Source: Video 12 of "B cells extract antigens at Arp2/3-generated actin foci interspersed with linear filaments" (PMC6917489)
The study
The authors place B cells on plasma membrane sheets (PMSs, made by sonicating HEK293T cells on glass) loaded with a surrogate antigen, and use live and super-resolution imaging, inhibitors and gene targeting to study how actin is organised while B cells take antigen from a surface.

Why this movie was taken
It is one of a pair following an actin-polymerising factor together with F-actin and antigen; this one follows the formin DIAPH1. A Ramos cell (human B cell lymphoma line) expressing DIAPH1-mRuby and Lifeact-GFP sits on a PMS loaded with anti-IgM F(ab')2, the surrogate antigen. No inhibitor is mentioned. TIRF imaging shows only the zone close to the glass. Panels, left to right: antigen (white), DIAPH1-mRuby (magenta), Lifeact-GFP (green, labels F-actin), overlay. The printed clock runs from 0.0 to 54.2 s, about 1.1 s per distinct frame. An arrow, absent at the start, marks an antigen cluster chosen by the authors. Scale not given.

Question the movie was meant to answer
How do the DIAPH1 and F-actin signals relate, in place and time, to the marked antigen cluster, and what happens to that cluster?

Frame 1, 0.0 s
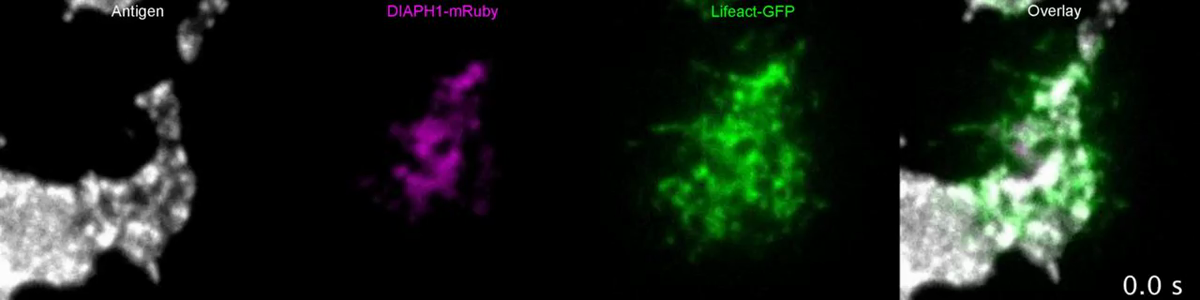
The Ramos B cell is already engaged with its antigen-bearing membrane sheet and appears to have begun gathering antigen before the clock starts. Anti-IgM F(ab')2 on the sheet binds and crosslinks surface IgM, the B cell receptor. In B cells generally, this signalling remodels cortical actin, draws receptor and antigen into clusters, and lets myosin II-generated force and endocytosis pull antigen off flexible membranes. DIAPH1 is a formin: once Rho-GTP relieves its autoinhibition, it nucleates and elongates unbranched filaments, whereas Arp2/3 builds branched networks. The experiment asks whether DIAPH1 and F-actin assemble at individual antigen clusters as these are handled.

Beneath the cell, antigen forms bright clumps separated by depleted gaps, while the sheet beyond the Lifeact footprint is more even; some of this patchiness could be original sheet structure. Lifeact shows F-actin as many small foci joined by a loose mesh, with thin filopodia-like spikes reaching over bare glass. DIAPH1 occupies a narrower zone, in patches through the central contact and along the antigen strip, partly beyond the sheet's edge. It therefore overlaps only part of the F-actin, and many actin foci have little DIAPH1. TIRF reports proximity to the glass, not whether the formin is active. No cluster is marked yet.

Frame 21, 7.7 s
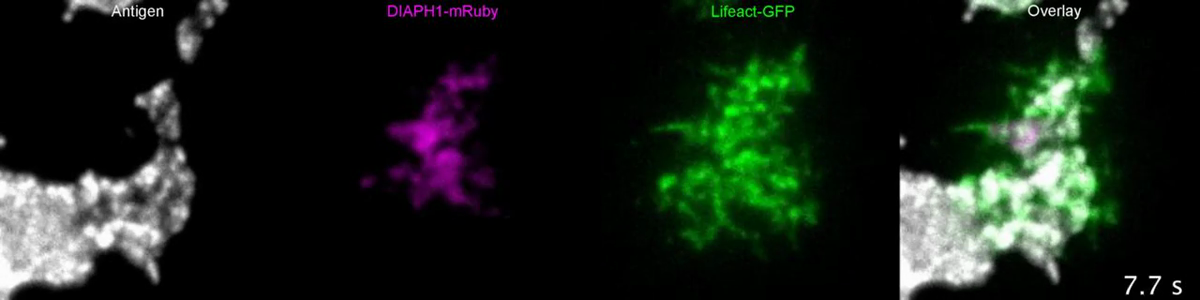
The B cell is rebuilding its contact-side actin within seconds, and in one place it gathers antigen. Lifeact foci shift and reshape from one frame to the next, and by 7.7 s part of the network over the broad sheet looks more like short, branching strands. Near the lower sheet edge, antigen fills the gap between two large clumps between about 2 and 4.4 s, joining them into a row that is still there at 7.7 s. Dragging by receptor-linked actin is a plausible cause, though the sheet membrane could also be folding. Most other clumps hold their places.

DIAPH1 also rearranges. The gap in its central patch closes, and signal nearly doubles near the base of a long spike over bare glass, where there is little antigen. Lifeact at that base hardly rises, but the spike itself brightens to a peak near 5.5 s, so formin-supported assembly in the spike is possible; membrane settling closer to the glass is the alternative. At the far end of the antigen strip, F-actin spreads modestly past the strip's edge with little DIAPH1.

Actin therefore turns over faster than most antigen moves. No cluster is marked yet, and no extraction is evident.

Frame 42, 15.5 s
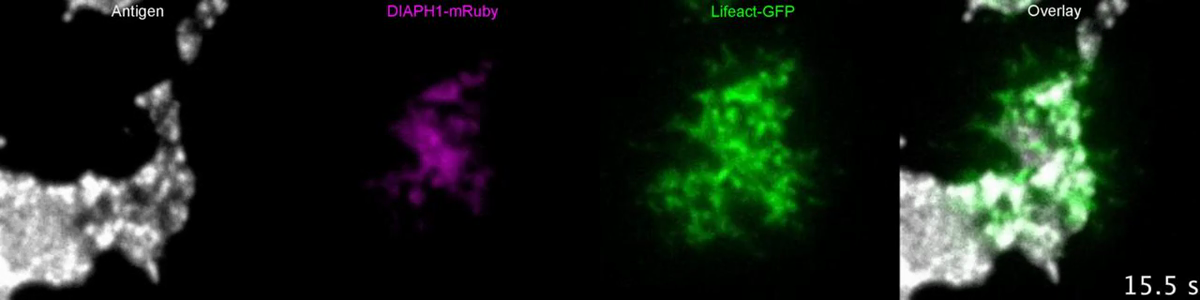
The B cell is assembling a denser actin patch on the outer part of the antigen strip, with DIAPH1 in much the same place. Separate Lifeact foci there give way at about 11 s to one bright patch, which is still present, though more elongated, at 15.5 s. DIAPH1 gathers over the same stretch at roughly the same time, too closely to say which leads. Local formin-driven polymerisation is a plausible source, but Arp2/3 nucleation or membrane pressing closer to the glass could also contribute.

Elsewhere the cell dismantles actin. The F-actin fringe beyond the strip's tip thins, and the long spike, which outlasted earlier turnover, fades after about 12 s to a stub. DIAPH1 also dims at its base, consistent with lost formin support, though bleaching or lift-off could contribute.

The antigen beneath the new patch has not visibly moved or dimmed, so any pulling there has not yet freed it. No cluster is marked.

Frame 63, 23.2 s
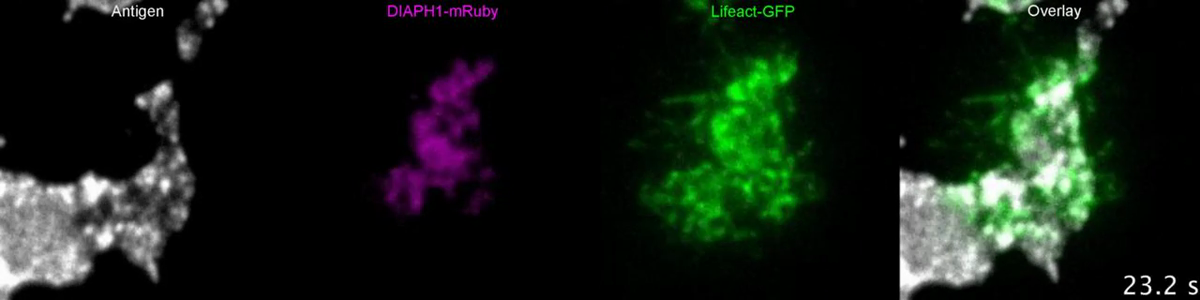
The B cell shifts its strongest actin assembly to the central contact, beside the antigen strip rather than on it. F-actin there thickens from about 17.7 s, condenses into a bright focus by 19.9 to 21.0 s, then opens into an arc by 23.2 s. DIAPH1 already occupied this largely antigen-free area and, after a short dip, only regains its earlier level, so the formin's arrival did not trigger the rise. Activation of resident DIAPH1 is possible, as are Arp2/3 nucleation or actomyosin gathering existing filaments. The actin patch on the outer strip breaks up and reforms within seconds.

The cell also extends a straight, filopodium-like spike over bare glass from about 18.8 s, without visible DIAPH1 along its shaft. Formins often build such bundles, but this one could use another polymerase or too little DIAPH1 to detect. DIAPH1 meanwhile gathers into a denser clump over the broad sheet's edge, without an equally bright actin focus.

Most antigen clumps stay in place, but the row of antigen along the lower sheet edge resolves into separate beads by about 22 s, so the cell is probably still reshaping it. Antigen also dims by about a seventh over this interval, on sheet outside the contact too, which points to bleaching rather than extraction. No cluster is marked.

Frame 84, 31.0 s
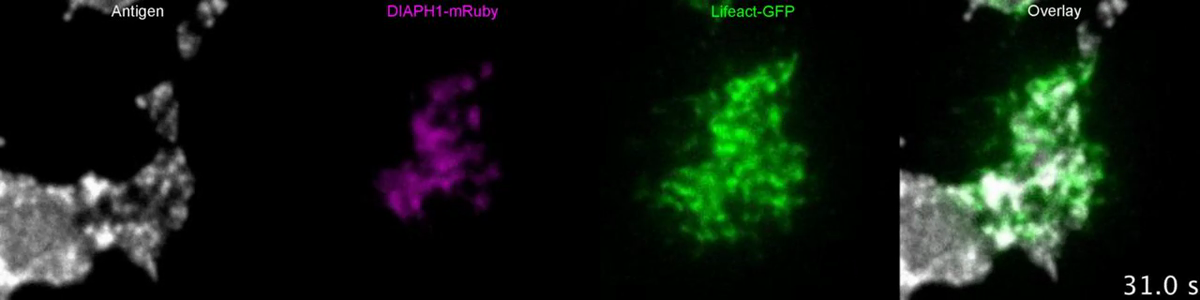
The B cell now appears to disturb the antigen-bearing sheet itself. The narrow neck joining the outer antigen strip to the broad sheet thins from about 27 s, and a dark gap separates them by 29.9 to 31.0 s. Antigen in the gap falls to near background, whereas equally faint antigen outside the contact loses only about a quarter, so bleaching does not explain the break. A bright antigen bead on the fragment's side of the gap loses about half its signal as well. Actomyosin pulling could have torn the neck or lifted it from the TIRF zone. The rest of the fragment dims no more than sheet outside the contact, so it shows no sign of extraction, and the clumps on the broad sheet hold their places.

On the fragment, a short way from the break, a DIAPH1 patch and an F-actin focus brighten together at about 29 to 31 s. This is a possible site of formin-built filaments near the tear, but little DIAPH1 lies on the bead itself.

Meanwhile the central F-actin arc disperses into a mesh of short strands, the spike over bare glass fades, and a pointed F-actin process extends from the strip's outer end. DIAPH1 otherwise thins and fragments along the strip but persists at the broad sheet's edge, so existing filaments or other nucleators probably sustain much of the strip's F-actin. No cluster is marked.

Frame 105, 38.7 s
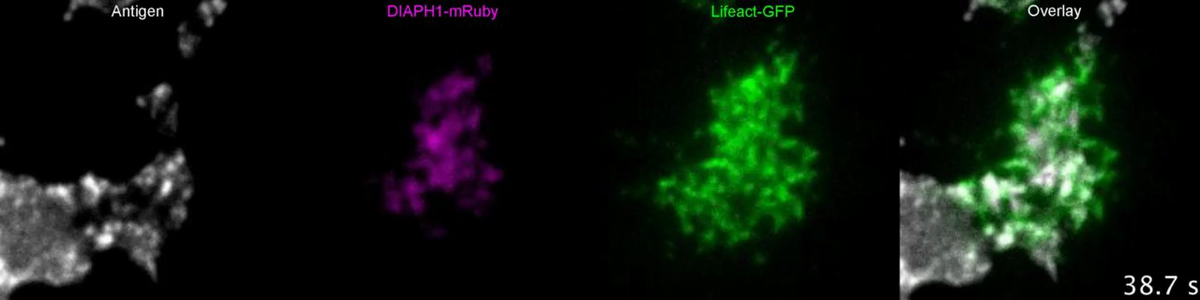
The B cell probably removes or lifts one small piece of antigen, the bead at the broken end of the outer fragment. That bead fades almost to nothing between 31 and 38.7 s, while equally bright antigen outside the contact loses only about a quarter to a third. F-actin grows over its site from about 35 s, with weak DIAPH1, but only once most of the bead's signal is gone, so neither can be said to have started the loss. TIRF cannot tell uptake from the torn edge curling off the glass.

The rest of the fragment shrinks to a small clump and faint remnants, but it dims in step with sheet outside the contact, so bleaching is enough to explain it. F-actin condenses over the surviving clump from about 35 s, and DIAPH1 forms a patch there from about 34 s, without speeding its loss. On the broad sheet, antigen between the clumps thins slightly more than sheet outside, while the clumps hold their positions, which fits some antigen gathering into clumps.

DIAPH1 loses its dense clump at the sheet's edge but stays in the largely antigen-free centre, brightening briefly near 34 s. F-actin persists at that edge and pushes small projections out on the far side with little DIAPH1, suggesting other nucleators or existing filaments sustain it. No cluster is marked.

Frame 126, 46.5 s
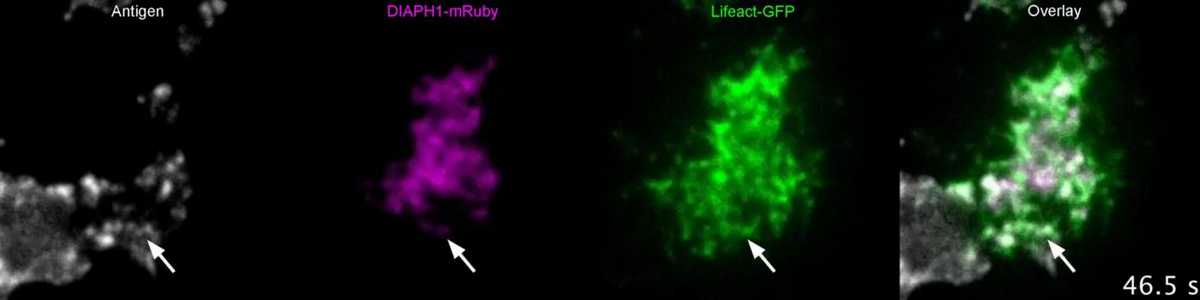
The B cell begins to move the marked antigen cluster along the sheet while it recruits DIAPH1 back to its contact face. The authors' arrow, present from 42.1 s, picks out a small cluster near the lower sheet edge, which sharpens at 42.1 to 43.2 s. From 44.3 s its antigen stretches toward a neighbouring clump, and by 45.4 to 46.5 s the brighter spot lies there and the original position has dimmed to about half. The cluster has therefore probably shifted sideways and merged with its neighbour, although exchange of brightness between two fixed clumps is possible. It has not left the sheet.

Actin is close at hand. At 41 to 42 s a short F-actin strand with faint DIAPH1 along it points from the contact's interior toward the cluster. A thin DIAPH1 streak then reaches the cluster at 44.3 to 46.5 s as it shifts, and by 46.5 s F-actin thickens at the new position. DIAPH1 there is far weaker than at the centre, so a part for the formin is suggested, not shown.

From about 42 s, separate DIAPH1 patches merge and brighten into a broad central domain. This recovery shows that bleaching alone cannot explain the earlier DIAPH1 losses. Lifeact also strengthens, but less, which favours recruitment over simple settling of the membrane.

Antigen keeps fading across the whole sheet, inside and outside the contact alike, so the loss of the fainter film is mainly bleaching.

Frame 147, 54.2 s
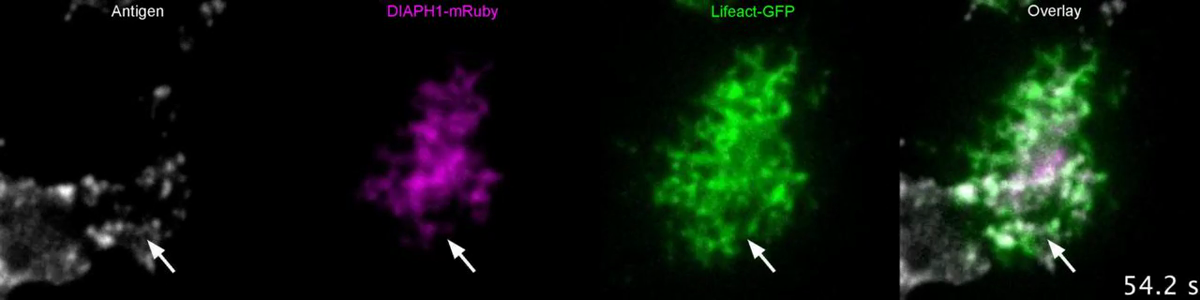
The B cell carries the marked antigen cluster along the sheet's edge and has not visibly taken it up by the end. The cluster pauses beside its new position until about 49.8 s, then moves again to the outer corner of that sheet lobe, where at 54.2 s it is a compact, isolated spot. Over the whole marked period it travels roughly a tenth of the contact's length. Its original site is nearly empty, which could be mistaken for removal. The spot itself dims less than sheet outside the contact does, so this movie shows displacement, not extraction.

F-actin accompanies the move. A bright focus, drawn out into a slanting strand, sits on the cluster at about 47 to 50 s, then weakens and lags slightly behind as the cluster moves on. The focus could be pushing, pulling or simply gathering at clustered receptors. A faint DIAPH1 streak touches the cluster's trailing side until about 52 s, but DIAPH1 is almost absent from it at 53 to 54 s. Its lower lobe then brightens beside a different clump that has stayed put.

Across the contact, DIAPH1 peaks at about 47.6 s, fades to about 51 s and partly recovers in the largely antigen-free centre by 54.2 s. The actin network opens into a coarser mesh, with forked projections at the outer end carrying little DIAPH1. DIAPH1 probably supports part of this network, with Arp2/3 or other nucleators contributing elsewhere.

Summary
The Ramos B cell binds anti-IgM through its B cell receptors and continually rebuilds contact-side actin, while it gathers, tears and moves antigen on the sheet beneath it. Lifeact foci and strands form and disperse within seconds, including an outer-strip patch (11 to 15.5 s) and a central focus that opens into an arc (20 to 23 s). Most clumps stay put, but antigen joins two clumps into a row at 2 to 4.4 s, which resolves into beads by 22 s. Between 27 and 31 s the antigen neck breaks, and a bead beside the break is lost by 38.7 s. DIAPH1 thins, then returns as a broad central domain from 42 s, peaking at 47.6 s. From 43 to 54 s the marked cluster moves along the sheet edge. Antigen dims overall by nearly four fifths, but equally inside and outside the contact, so this is mainly bleaching and no net depletion by the cell is shown. Myosin IIa helps B cells internalise antigen from such sheets (PMC5986709), but myosin and force were not imaged here.

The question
Partly answered. The cluster sharpens at 42.1 to 43.2 s, shifts sideways to or into a neighbouring clump by 45.4 to 46.5 s, and moves again after 49.8 s to the sheet's outer corner, where it remains as a compact spot. Its original site empties, but uptake is not seen. An F-actin strand with faint DIAPH1 points toward it at 41 to 42 s. A thin DIAPH1 streak reaches it at 44.3 s, as it starts to move, and trails it until about 52 s. An F-actin focus sits on it at about 47 to 50 s. F-actin is therefore clearly associated with the moving cluster, and DIAPH1 weakly and briefly, arriving before the brightest F-actin. One event cannot show whether DIAPH1 builds that actin or drives the move.

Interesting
1. DIAPH1 follows F-actin in fine detail across the contact, but neither follows antigen closely, and DIAPH1 is often strongest in the antigen-free centre. It may support a general network rather than act at each cluster. In mouse B cells on anti-IgM with ICAM-1, mDia1 builds contractile actin arcs that sweep receptor clusters inward (PMC9142150); no such arcs or inward sweep are seen here. The pattern is clear, its meaning uncertain. Test: measure both signals around many clusters, with an active-RhoA reporter and with formin or Arp2/3 inhibition.

2. DIAPH1 nearly doubles between 38.7 and 47.6 s, while Lifeact rises much less. This could be a recruitment pulse or membrane settling onto the glass. Moderate confidence in recruitment, since settling should raise both. Test: add a membrane marker and record longer for repeated pulses.

3. The antigen neck breaks by 31 s and the bead beside it then vanishes, both well beyond bleaching. The cell may tear sheet membrane and take up or curl back the torn end. Moderate confidence in the break, low in uptake. Test: label sheet lipid separately, image in three dimensions, and inhibit myosin II.

